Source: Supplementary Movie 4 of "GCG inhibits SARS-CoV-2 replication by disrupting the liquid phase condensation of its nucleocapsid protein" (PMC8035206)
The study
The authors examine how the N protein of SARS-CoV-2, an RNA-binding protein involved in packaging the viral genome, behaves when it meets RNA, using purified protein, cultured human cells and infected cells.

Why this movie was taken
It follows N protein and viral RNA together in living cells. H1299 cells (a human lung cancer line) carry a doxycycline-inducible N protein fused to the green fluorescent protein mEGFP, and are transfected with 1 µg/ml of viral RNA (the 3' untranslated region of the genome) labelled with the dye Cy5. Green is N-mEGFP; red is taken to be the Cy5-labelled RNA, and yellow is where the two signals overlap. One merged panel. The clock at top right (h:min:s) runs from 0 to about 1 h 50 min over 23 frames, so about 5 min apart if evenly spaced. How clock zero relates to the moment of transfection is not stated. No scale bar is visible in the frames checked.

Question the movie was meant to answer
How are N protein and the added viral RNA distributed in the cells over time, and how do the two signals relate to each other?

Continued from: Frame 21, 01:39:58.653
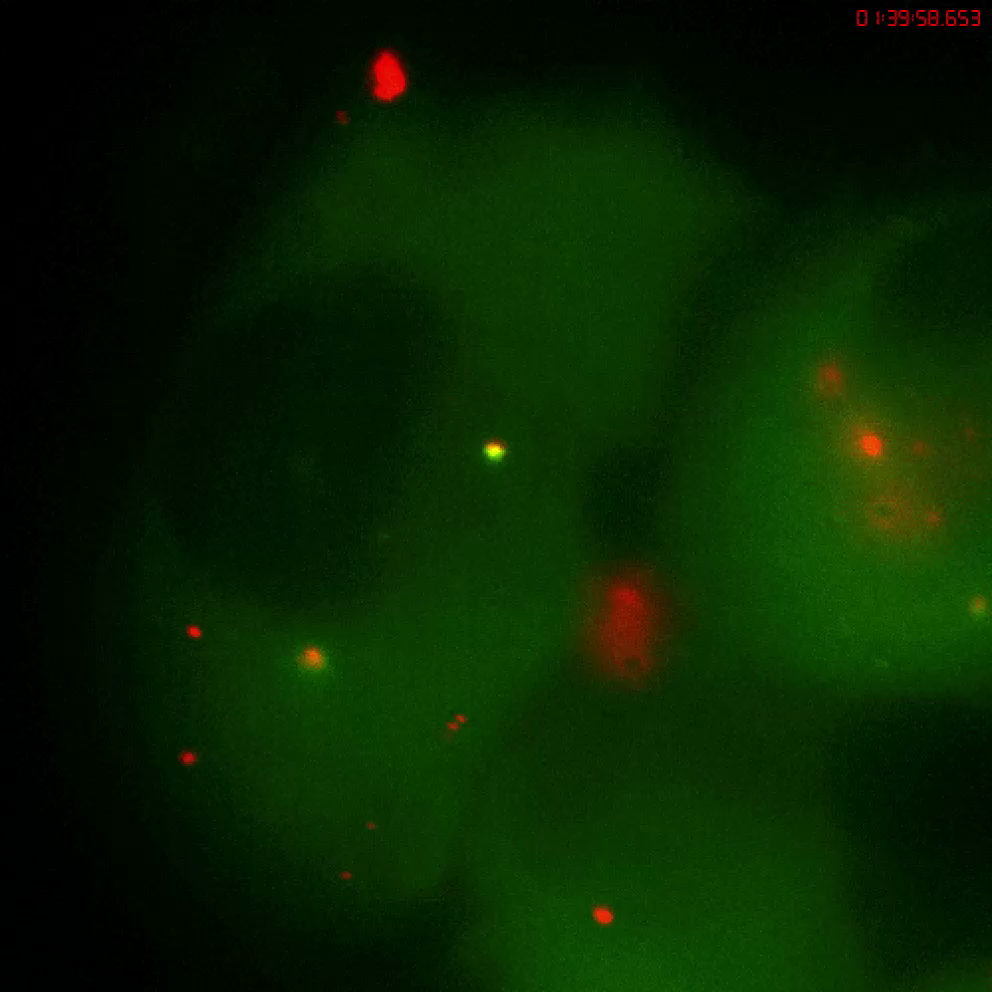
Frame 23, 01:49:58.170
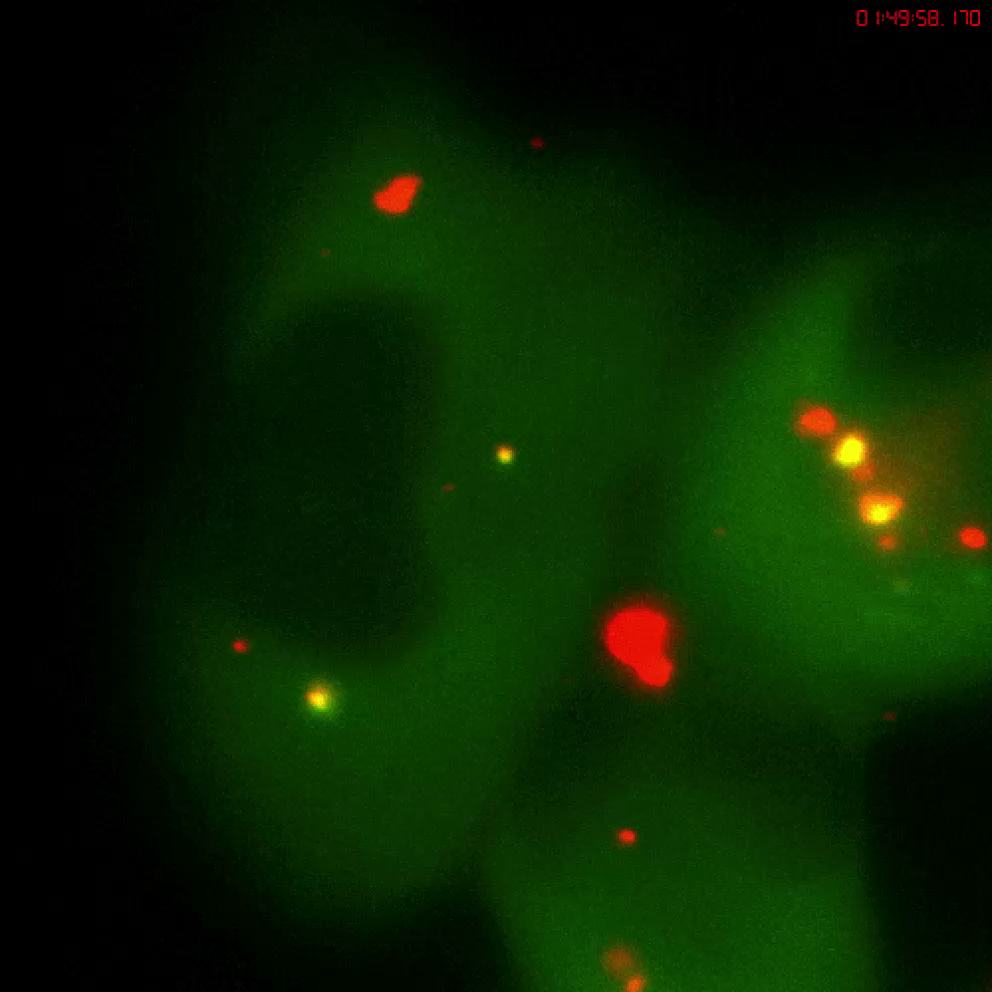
The far cell has kept its N-RNA assemblies: within five minutes two dense N-mEGFP foci reappear on Cy5 RNA and persist to the end. The upper one reappears where a Cy5 spot without an N peak had just been, and the junctional clump sharpens in the same step, so the earlier fading was mostly defocus. That also means an N-packed assembly can look N-poor at one focal setting. Some N loss remains possible: their N-bright area is about half that at 01:25, while the Cy5 area falls less. They lie close together without fusing. The bright RNA extends beyond the N core, but a small fixed offset between the two signals and display saturation limit claims about mixing.

RNA-rich deposits beside them and the junctional clump remain N-poor, again suggesting that accessibility matters more than RNA amount. The large cell's upper clump moves inward over its cytoplasm in two steps, probably by surface transport or uptake, yet gains no clear N shell.

The large cell's two foci persist but are much smaller than at 01:05, by roughly 60% and 80% in apparent area, while its diffuse N is steady; slow dissolution, compaction or depth could explain this. Its nucleus becomes taller and straighter-sided. In the lower neighbour, an N-RNA focus is seen, perhaps the earlier one returning, then meets the field edge, so its loss of N cannot be judged.

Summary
N is a multivalent RNA-binding protein, so it can bridge exposed RNAs into dense assemblies while staying dispersed elsewhere. At 0 min, N-mEGFP fills the cytoplasm smoothly and is largely kept out of the nuclei, despite abundant host RNA. From about 5 to 40 min, Cy5 RNA lands on the cells as compact deposits that gather no N, probably because carrier or endosomal membrane shields it. The far cell shows the first clear small N foci at 45–55 min, and an N-RNA patch drifts into view already assembled. In the large cell, round N foci appear with Cy5 between 55 and 60 min, near deposits that had stayed N-free through several focal shifts. In the far cell, a second dense N focus shows at 01:20, but a focal shift in the same step leaves its true onset uncertain. The large-cell step fits sudden RNA exposure followed by binding and bridging. N-RNA foci remain at 01:50, smaller than at first, while other RNA deposits stay N-poor. Several apparent fadings were probably defocus.

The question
N stays mostly diffuse in the cytoplasm, while viral RNA arrives as discrete deposits that first lack N; some later become enriched in N. The movie answers the distribution question clearly at this resolution: compare 00:00 and 00:25 (diffuse N), 00:55 (first foci) and 01:25 and 01:50 (bright N on Cy5 beside N-poor RNA). It answers the relationship only partly. In the large cell RNA arrival precedes co-assembly, but RNA amount alone does not predict it. "N-poor" means no visible enrichment, not proven exclusion, because small dips in the N signal at bright Cy5 also occur over clumps outside the cells. RNA accessibility is my inference, since no membrane marker is shown. This movie has no control RNA, so sequence specificity is untested. In the authors' companion movies, N foci in H1299 cells given the synthetic RNA poly(I:C) fuse and recover after bleaching, so a non-viral RNA also accompanies liquid-like foci, although fluidity is not measured here. Few cells and focal shifts limit tracking.

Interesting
First, N recruitment in the large cell follows a lag and then occurs within one five-minute interval. Endosomal rupture could set this timing; in other work, galectin-marked endosome damage permits RNA release, though only a small fraction of the cargo escapes (PMC12217163). I am moderately confident in the large-cell step, less in the far-cell one because an N-packed focus there later looked N-poor when out of focus. Faster z-stacks with a galectin-9 damage reporter would test whether rupture comes first.

Second, foci seem to shrink while diffuse N holds steady: the large-cell foci lose roughly 60% and 80% of their apparent area from 01:05 to 01:50, and in the far cell N-bright area falls more than Cy5 area after 01:25. RNA decay, compaction or slow N release could explain this, but so could depth and display saturation. I have low to moderate confidence. 3D imaging of unsaturated intensities and two-colour FRAP would help, and a G3BP1 label would show whether stress-granule proteins contribute.

Third, a large-cell N-RNA focus appears to travel around the nucleus, mostly after 01:30, as the nucleus draws in its lobe on that side. Motor transport, cytoplasmic flow or cell reshaping could carry it. Confidence that foci move is moderate, in which focus and by what mechanism low. Faster tracking with labelled microtubules, with and without nocodazole, would distinguish these.

